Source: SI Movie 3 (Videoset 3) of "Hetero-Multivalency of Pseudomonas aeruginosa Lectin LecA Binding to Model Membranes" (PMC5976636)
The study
LecA is a bacterial adhesin with four sugar-binding sites, arranged as two pairs facing opposite directions, so one molecule can in principle link two surfaces. The authors measure and simulate its binding to lipid bilayers carrying one or more galactose-terminated glycolipids.

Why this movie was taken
It belongs to a set of three used to compare binding avidity by colloid aggregation. No cells are present. The round objects are silica beads coated with a supported lipid bilayer and blocked with BSA, added to a LecA solution in a polyethylene glycol-coated well. In this movie the bilayer contains 4 mol% LacCer (lactosylceramide); the companion movies use 1 mol% Gb3, or 1 mol% Gb3 plus 4 mol% LacCer. The identification rests on file order and the supplementary legend. Single panel, inverted optical microscope, 20x objective, no fluorescent marker. Frames are 4.8 s apart, 415 frames, about 33 min in all. No scale bar or clock.

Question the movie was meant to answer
How do beads with this bilayer behave when they meet in the presence of LecA, and does the number of single beads change over time?

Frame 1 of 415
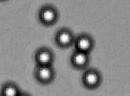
The system is a stripped-down model of bacterial lectin adhesion: silica beads stand in for host cells, each wrapped in a supported lipid bilayer carrying 4 mol% LacCer, with LecA in solution. LecA's paired binding sites face opposite ways, so a tetramer held by galactose on one bead can also grip a second bead; in other work LecA links Gb3-bearing vesicles this way (PMC5792463). LecA prefers the α-linked galactose of Gb3 and in solution hardly recognises lactose, the sugar on LacCer (PMC8350385), so a lasting bridge here probably needs many bonds at once. If the bilayer is fluid, LacCer could diffuse into a contact and add to them. BSA covers exposed silica and the PEG coating limits sticking to the well, which should leave Brownian motion to bring beads together. The movie tests whether those encounters end in capture or escape.

At the start, the beads are sparse and mostly single or paired. Two pairs have nearly identical centre-to-centre spacing, as expected for beads in contact; the dark overlap between them is partly optical. A third bead lies close to one pair but is spaced about a quarter of a bead diameter wider, so it is probably not bound, and two others stand apart. One frame cannot separate LecA-bridged pairs from chance neighbours; a bridged pair should hold its spacing as it moves for as long as its bridges last.

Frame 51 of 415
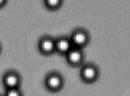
Bead contacts turn out to be reversible: over these 4 min both starting pairs come apart and new ones form, so the LacCer membranes do not capture each other on every encounter. One pair separates within the first 30 s. The other turns while its spacing stays almost constant for about 2.4 min, opens, recloses for 10-20 s, and is apart for good by 3 min. A bead from the first pair meets the neighbouring single bead just after that and the two hold contact spacing for the last minute, while that neighbour is now reaching one member of the second pair, leaving a loose cluster. Its former partner sits nearby at a wider spacing, so the cluster is not a compact bonded aggregate.

The gap between free beads jitters by about a tenth of a bead diameter from one frame to the next, so a pair that keeps its spacing to about 1% for minutes is held by an attraction, probably a few LecA bridges that unbind before enough others form. Brownian proximity without any bridge could still explain the briefest contacts. Beads crossing the field's edge prevent a reliable count of singles.

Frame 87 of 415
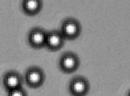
The loose cluster breaks up over these 3 min, so gathering several LacCer beads has not locked them together. Its central bead's firm contact is with the second-pair member it had just reached: their spacing stays constant for about 2 min, then opens, and within half a minute they are clearly separate. Its other neighbour looks close throughout but is not: their contact opens after about 30 s, the gap reaches nearly a fifth of a bead diameter, and they touch again only for the last 50 s. LecA spans nanometres, so any bridges there broke and re-formed. A fourth bead leaves, returns, leaves again and is now approaching the central bead. The lone bead nears the edge pair without making clear contact.

The range of dwell times fits contacts held by few LecA bridges, each probably too short-lived on LacCer to last until reinforced. The three beads bend as they drift, even in the first half minute while both contacts are closed, which suggests the contacts can roll or slide, as mobile glycolipids in a fluid bilayer would allow. Nonspecific attraction remains possible, since this movie has no LecA-free comparison.

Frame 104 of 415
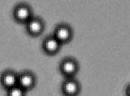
The central bead swaps partners in these 80 s, exchanging a contact that was already failing for one that holds. The approaching bead closes to contact spacing at about 35 s and from then on the gap does not measurably change. The old neighbour is loosening from the start: its gap wavers between almost nothing and a sixth of a bead diameter, grows to a fifth by about 60 s, and in the last 10 s it breaks away to half a diameter and nears the bead at the field's top, though their spacing is still a little wide.

Repeated contact over several minutes therefore did not build a lasting bond; LecA bridges, if present, probably stay few or turn over faster than they accumulate. LacCer and LecA could shift to the new contact through a fluid bilayer, but a single exchange may be chance.

The lone bead moves in against the edge pair to make a compact trio. It hovers within about a fifth of a diameter for 40 s and comes to touching distance only in the last 15 s, still slightly loose, so it is too early to call it bound. Another pair approaches, parts and approaches again, the pattern expected of Brownian encounters with little or no attraction.

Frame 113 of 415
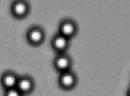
Some LacCer contacts now hold while others fail within seconds, so encounter time alone does not decide capture. Over these 43 s the central bead and its new partner keep almost constant spacing while they turn and drift together, about a minute and a half after meeting. That is better evidence of attraction than mere proximity, probably a few LecA bridges, though this bilayer has already released longer contacts.

The old neighbour, by contrast, leaves the top bead within about 10 s, comes back toward the central bead, then drifts off without touching, so it gains neither partner.

The other pair touches for only 5-10 s at mid-interval, then loosens to about a tenth of a bead diameter. Its upper bead approaches the central bead, leaving a four-bead string whose middle gap is still too wide to count as a bond. The single beads are regrouping, not clearly decreasing. In the edge trio the newest member settles: after hovering just off its neighbour it drops to contact spacing at about 20 s and stays there, the first sign that this encounter ended in capture.

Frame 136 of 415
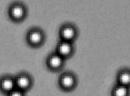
The string exchanges contacts over these 110 s: its third bead moves from its lower partner to the central bead, which now sits between two neighbours. The handover is not a single snap. All four beads draw together by about 20 s, then the lower contact opens. The new contact reopens around 60 s, closes again by about 70 s and holds through the last 40 s.

That sequence fits sparse LecA bridges that may fail before enough accumulate, though the first touches could be Brownian alone. The three-bead chain then bends at near-constant spacing, so its contacts hold beads together without fixing their angle, probably because bridged LacCer can move in a fluid bilayer.

The central bead and its upper partner have now stayed close for about 3 min, as has the edge trio, strengthening the case for attraction. The old neighbour approaches again but leaves without clear contact. A close pair drifts in at the opposite edge; its arrival is no evidence of new aggregation.

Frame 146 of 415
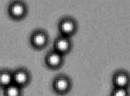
The contact between the central bead and its upper partner, closed without a measurable gap for about 3.4 min, lets go, while the central bead's newer contact with the third bead outlasts it by about 40 s. The upper gap opens within the first 10 s, widens to a quarter to a third of a bead diameter by 25-40 s, then partly closes without returning to contact. LecA spans only nanometres, so any bridges there must have broken; the partial return is probably Brownian. Duration again did not make a LacCer contact permanent, which fits few, fast-exchanging bonds. The lower contact keeps constant spacing until the last view, when a gap of about 7% of a diameter appears, far more than its earlier fluctuation and more than LecA could bridge, so it too seems to have just released.

The edge trio, over 3 min old, turns and drifts as a unit. Now that all three beads are in view, two of its sides are at contact spacing, while the third is slightly open, so it is two contacts on a shared bead rather than a closed triangle. It has outlasted its neighbouring chain. The opposite edge pair also turns without opening. The third bead's former partner nears it briefly, then drifts off, and a single bead approaches the chain without touching.

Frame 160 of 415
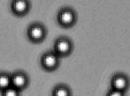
The chain comes apart over these 67 s: both of the central bead's contacts have now failed, so its hold on the third bead outlasted the upper one by less than a minute. The third bead's gap passes a quarter of a bead diameter within 10 s and approaches half by about 35 s, while the upper partner hovers just short of contact, nearly touching once at about 30 s. By about 45 s both gaps are similar; the upper partner then moves off quickly, leaving most of a bead diameter of open fluid, and the third bead comes back without fully closing. LecA cannot span these gaps, so this late regrouping is probably Brownian. Any bridges at the earlier contacts were probably too few or short-lived to keep the LacCer membranes together.

The edge trio instead keeps its shape at over 4 min. Its two closed sides stay closed, and the slightly open third side hardly changes while that bead is well in view, so the two outer beads do not swing about the shared one as the beads of the loose chain did. That stiffness suggests more bonds per contact or nonspecific sticking; one trio cannot tell these apart. The nearby single bead again leaves without touching, so encounters are still not steadily depleting the singles.

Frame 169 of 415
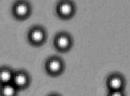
The central bead and the third bead fail to re-bind: over these 43 s they stay unbound neighbours and finish farther apart. Their gap widens to about half a bead diameter by 20 s, narrows to about a third by 35 s, then opens to more than half in the last 10 s. This wandering, without ever reaching contact, looks like free Brownian motion, so their earlier bond left no lasting tether. The upper partner also stays away, and the nearby single bead nears the central bead to about half a diameter without touching.

The trio turns and drifts further into view with its shape unchanged at over 5 min, so it is not pinned to the well. Two of its sides are closed and the third stays open by about 7% of a diameter, with the angle between the contacts near 65°. Its cohesion lies in two contacts that neither open nor hinge, perhaps because each carries many LecA bridges, though nonspecific sticking would look the same. The opposite edge pair also turns while staying close, over 3 min after appearing, so one contact can sometimes last too. Another single is leaving the field, so its loss is not capture.

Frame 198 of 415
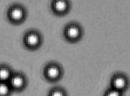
The freed beads keep wandering without re-binding, so nearly 16 min in, mixing LacCer beads with LecA has not produced steady aggregation. Over these 139 s the central bead hovers between the third bead and the nearby single for about 70 s. It comes within half a bead diameter of the single, then moves away from both over the second half. That takes it toward its former upper partner, but at least two-thirds of a diameter stays open between them. A bead entering the field stops about half a diameter short of the third bead, so no new contact forms.

The edge trio holds its spacing at over 7 min, and the opposite pair swings around yet stays together nearly 6 min after appearing. Persistent clusters therefore coexist with beads that release each other. The trio's angle stays within about 1° of 65° even as the whole cluster rotates and with one side slightly open, whereas the earlier chain flexed by tens of degrees. Locked angles like this are also what beads carrying 1 mol% Gb3 show in the companion movie, so the trio's contacts resemble high-avidity ones. Its beads may carry more LacCer, giving more LecA bridges, or bilayer defects that allow nonspecific sticking; this movie cannot tell which.

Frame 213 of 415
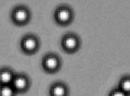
The single LacCer beads converge without binding over these 72 s, so there are still no encounters for LecA to act on among them. The third bead moves up between two other singles, which it nears from about one and a half and two bead diameters of open fluid down to under one; most of its approach to the nearer one takes the first 25 s. That gap reaches about two-thirds of a diameter, then widens again. The beads move in opposing directions, so shared flow cannot explain this. LecA cannot pull across such distances either, leaving Brownian motion as the probable cause. The entering bead and the third bead also drift apart. The present even spacing is probably chance, since earlier beads touched freely.

The trio, at nearly 9 min, keeps its two closed contacts and fixed angle, and the opposite pair, at nearly 7 min and now slipping toward the edge, still appears joined. Capture thus remains confined to a few beads, with singles still not depleted about 17 min in. Edge beads coming further into view are arrivals, not releases.

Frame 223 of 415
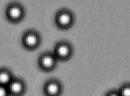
The third bead now nears one of the singles it had been wandering between, the first close approach among these freed LacCer beads in several minutes. Over 48 s their gap shrinks from about three-quarters of a bead diameter to half within 10 s, pauses, then narrows again to about a fifth by 30 s, where it wavers for the last 20 s. The single does most of the moving while its neighbours go in different directions, so Brownian search is the likeliest cause.

Their dark rims merge, but that is partly optical: their centres remain wider apart than touching beads, so LecA does not bridge them yet. Binding would require them to close further and then keep their spacing.

The trio, at over 9 min, and the opposite pair, nearly 8 min after appearing, keep their tighter spacing as they drift toward the edges, so their departure would not mean release. The other singles remain well apart.

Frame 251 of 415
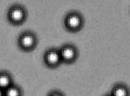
The third bead and the single reach contact in the second half of these 134 s, the first new LacCer contact among the freed beads in many minutes. The approach is halting: their gap stays at about a fifth of a bead diameter for about a minute, dips to less than a tenth at about 65 s, and within 5 s has reopened to a third. It then shrinks again by degrees and closes to contact spacing at about 110 s. The reopening suggests Brownian motion brought them together, since firm LecA bridges would have resisted it.

Over the last 25 s the new pair turns by roughly 25° with its spacing unchanged. That constancy, against the jitter of the approach, is the mark of an attraction that lets the beads roll or slide, but earlier contacts passed the same test and later let go, so a few exchanging LecA bridges are only a possibility.

The two trio members still in view keep contact spacing at about 12 min. The opposite pair is too far out of view to judge. Other singles remain apart at 20 min, and the bead slipping out of the field is not captured.

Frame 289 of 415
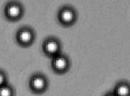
The new LacCer pair lets go almost at once, so its contact, like the others among these freed beads, never matured into a stable bond. Counting from its formation, it was tight for only about half a minute: the gap opens within 10 s here and is about a fifth of a bead diameter by 30 s. It stays near that until about 90 s, widens to nearly half a diameter by 115 s, then closes to less than a tenth by 140 s. After that it wavers, almost touching at about 175 s before springing back to a fifth at the end. LecA spans only nanometres, so for nearly all of this time the two beads are unbridged neighbours, even where their rims merge optically. Their return without lasting contact is probably Brownian, and their shared turning earlier did not signal firm binding.

Two other singles approach to within about a third of a diameter by 115 s, then part without touching. The single that had been slipping out of view returns and nears the pair.

The two visible trio members still appear joined at over 14 min, while the opposite pair remains too cropped to judge. Such lasting contact thus remains the exception at 23 min, and singles persist.

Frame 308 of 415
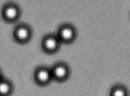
The old LacCer pair splits, and each member gains a new neighbour, but only one exchange reaches contact. The old gap stays near a fifth of a bead diameter for about 15 s, then opens to a full diameter by 60 s. Meanwhile, the lower member moves away and closes about a diameter of fluid to the single below it, reaching contact by about 50 s. Because the separating beads were already unbridged, this is probably Brownian regrouping rather than LecA bonds handing over.

The new contact holds for about 30 s as the pair turns, then loosens to roughly a tenth of a diameter. A few short-lived LecA bridges could explain that, but so could chance proximity. The upper member and the single above it stop about a fifth to a quarter of a diameter apart. Two other singles close to about a quarter by 75 s, then part to half without touching.

Capture of the remaining singles is still not evident at over 24 min. The edge trio and the opposite pair are too cropped to judge.

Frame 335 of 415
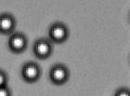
The LacCer pair that formed last loses its contact for good in this interval, so the freed beads are again all unbound at nearly 27 min. Its loosened gap first closes back to contact at about 15 s and stays shut for roughly 20 s, then widens overall, exceeding a quarter of a bead diameter by about 60 s and reaching roughly three-quarters by 130 s. The partial loosening seen before was therefore not yet escape, but the recontact did not last. If LecA bridged it at all, the bonds probably failed before enough accumulated on the weak LacCer ligand; a purely Brownian touch would look the same.

The pair above never reaches contact: its gap swings out to about four-fifths of a diameter by 45 s and ends near two-fifths. The two other singles also stay apart. Five beads now crowd loosely with open fluid between them all, which LecA cannot span, so proximity is not aggregation.

Two trio members, partly back in view, still appear tightly joined after almost 19 min, consistent with lasting capture being confined to a few beads.

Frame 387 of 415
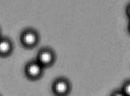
One bead from the loose group becomes a temporary hub, meeting three neighbours in turn, so LacCer contacts still form at almost 31 min but each lasts only about half a minute. The hub first comes within about a tenth of a bead diameter of the bead below it at 45-55 s, without touching. It then turns to another bead, touches it for a moment at about 60 s, and from about 85 s holds it at contact spacing for some 35 s. That contact opens to nearly a third of a diameter by 145 s, closes for another 35 s from about 180 s, and opens again to a quarter; they end about a tenth apart. The upper bead joins only while the first partner is off or loose: it nearly touches the hub at 145-165 s, then leaves and ends half a diameter away. At no point are both of the hub's contacts closed together.

LecA cannot reach across these gaps, so the repeated return of one partner means re-encounter, not a continuous bond. Each tight spell suggests a few LecA bridges that form and fail within tens of seconds, and nearness makes the next touch likely; Brownian proximity or nonspecific attraction is not excluded.

The two visible trio members leave the field without visibly separating, so their loss is not release. Close beads entering at the opposite edge are likewise no proof of new capture.

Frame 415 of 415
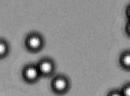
The hub and its partner go on touching and letting go, and end the movie in contact. Their small gap closes at about 10 s, reopens to over a tenth of a bead diameter by about 50 s, shuts for 10-15 s, loosens slightly, and is at contact spacing for most of the last 45 s, with one momentary opening. Over the first 70 s their axis swings by about 40°, then turns back by roughly 30° within 25 s. The gap was partly open during both swings, so they show two beads tumbling past each other rather than rolling on a held bond. Even so, they keep coming back to the same contact spacing, as if a few LecA bridges form, fail and re-form; nonspecific attraction would look similar.

The lower bead closes from about one diameter of fluid to a fifth by 100 s, then backs off, too far for LecA to bridge. The upper bead wanders without touching.

After 33 min no freed bead has gained a permanent partner; the longest unbroken hold among them remains the central pair's 3.4 min. Contacts stay selective and reversible, and singles persist, with another entering, so aggregation on LacCer alone looks weak. Field exchange prevents a firm count.

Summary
LecA's opposed sugar-binding sites could bridge two membranes, and here bilayer-coated beads carrying LacCer test whether those bridges hold. Brownian motion repeatedly brings beads together; any capture probably depends on enough weak LecA–galactose bonds forming before the beads part. One starting pair separates within 30 s, the other by 3 min. A central bead then changes partners: one contact lasts about 2 min, another opens and recloses before failing near 8 min, and the longest holds about 3.4 min, from 7.4 to 10.8 min. The three-bead chain around it is apart by 12.7 min. The freed beads wander without contact until about 20 min; that new pair lasts about half a minute, and another, formed near 24 min, touches twice and is gone by 27 min. From 28 min a hub bead touches one partner again and again, for up to about 45 s at a time with open gaps between, and is in contact when the movie ends. By contrast, a trio that closes at about 8.5 min keeps its shape while fully visible, and two members remain joined until leaving near 30 min. Most contacts are reversible, with a persistent minority.

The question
LacCer beads often meet without capture, and every well-followed contact that can be traced among the freed beads releases, except the one still closed in frame 415: the pairs in frame 1 are gone by frame 51, the chain of frames 128–136 is apart by frame 160, and the contact in frame 251 has opened by frame 256. A contact is unmistakable here: spacing then varies by about 1% of a bead diameter, whereas free beads' gaps jitter by about 10% per frame. Only the trio (frames 108–350) and probably the cropped pair at the opposite edge persist. Singles show no clear, steady decline, but beads crossing the edges of this small field prevent a reliable count. The companion movies give the comparison. With 1 mol% Gb3, all six contacts followed, four of them new, stay closed to the end of a 6 min movie. With 1 mol% Gb3 plus 4 mol% LacCer, two contacts form and hold, while other beads close to about a tenth of a diameter and part. That ranks LacCer alone as weakest, on small numbers, in line with the supplement, which reports linkages too unstable to maintain clusters. Without a LecA-free control, attraction in any one contact cannot be assigned to LecA.

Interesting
First, contacts differ in stiffness as well as duration. The LacCer chain flexed from about 174° to 146° with both contacts closed, while bonded Gb3 beads in the companion movie kept their angles to about 1°. Few bridges may act as a hinge and many as a clamp, so joint stiffness could report the number of bonds. I am moderately sure of the difference, but one chain shows it best. Marked beads, varied ligand density, and a gel-phase bilayer or FRAP would test it.

Second, the trio behaves like the Gb3 clusters. Its angle stays near 65° for minutes, with one side slightly open, so mutual contacts on every side are not what holds it. More LacCer on those beads or a bilayer defect that lets silica stick could explain it. Fluorescent lipid measured per bead, and free galactose added late, would separate these: galactose should release a LecA bond but not a defect.

Third, even contacts lasting minutes release, so duration did not guarantee strengthening. Bonds may turn over quickly, or excess LecA may occupy LacCer on both beads and leave few free sugars to bridge. This is speculative. Titrating LecA, imaging labelled LecA at contacts and pulling beads apart after set times would distinguish them.

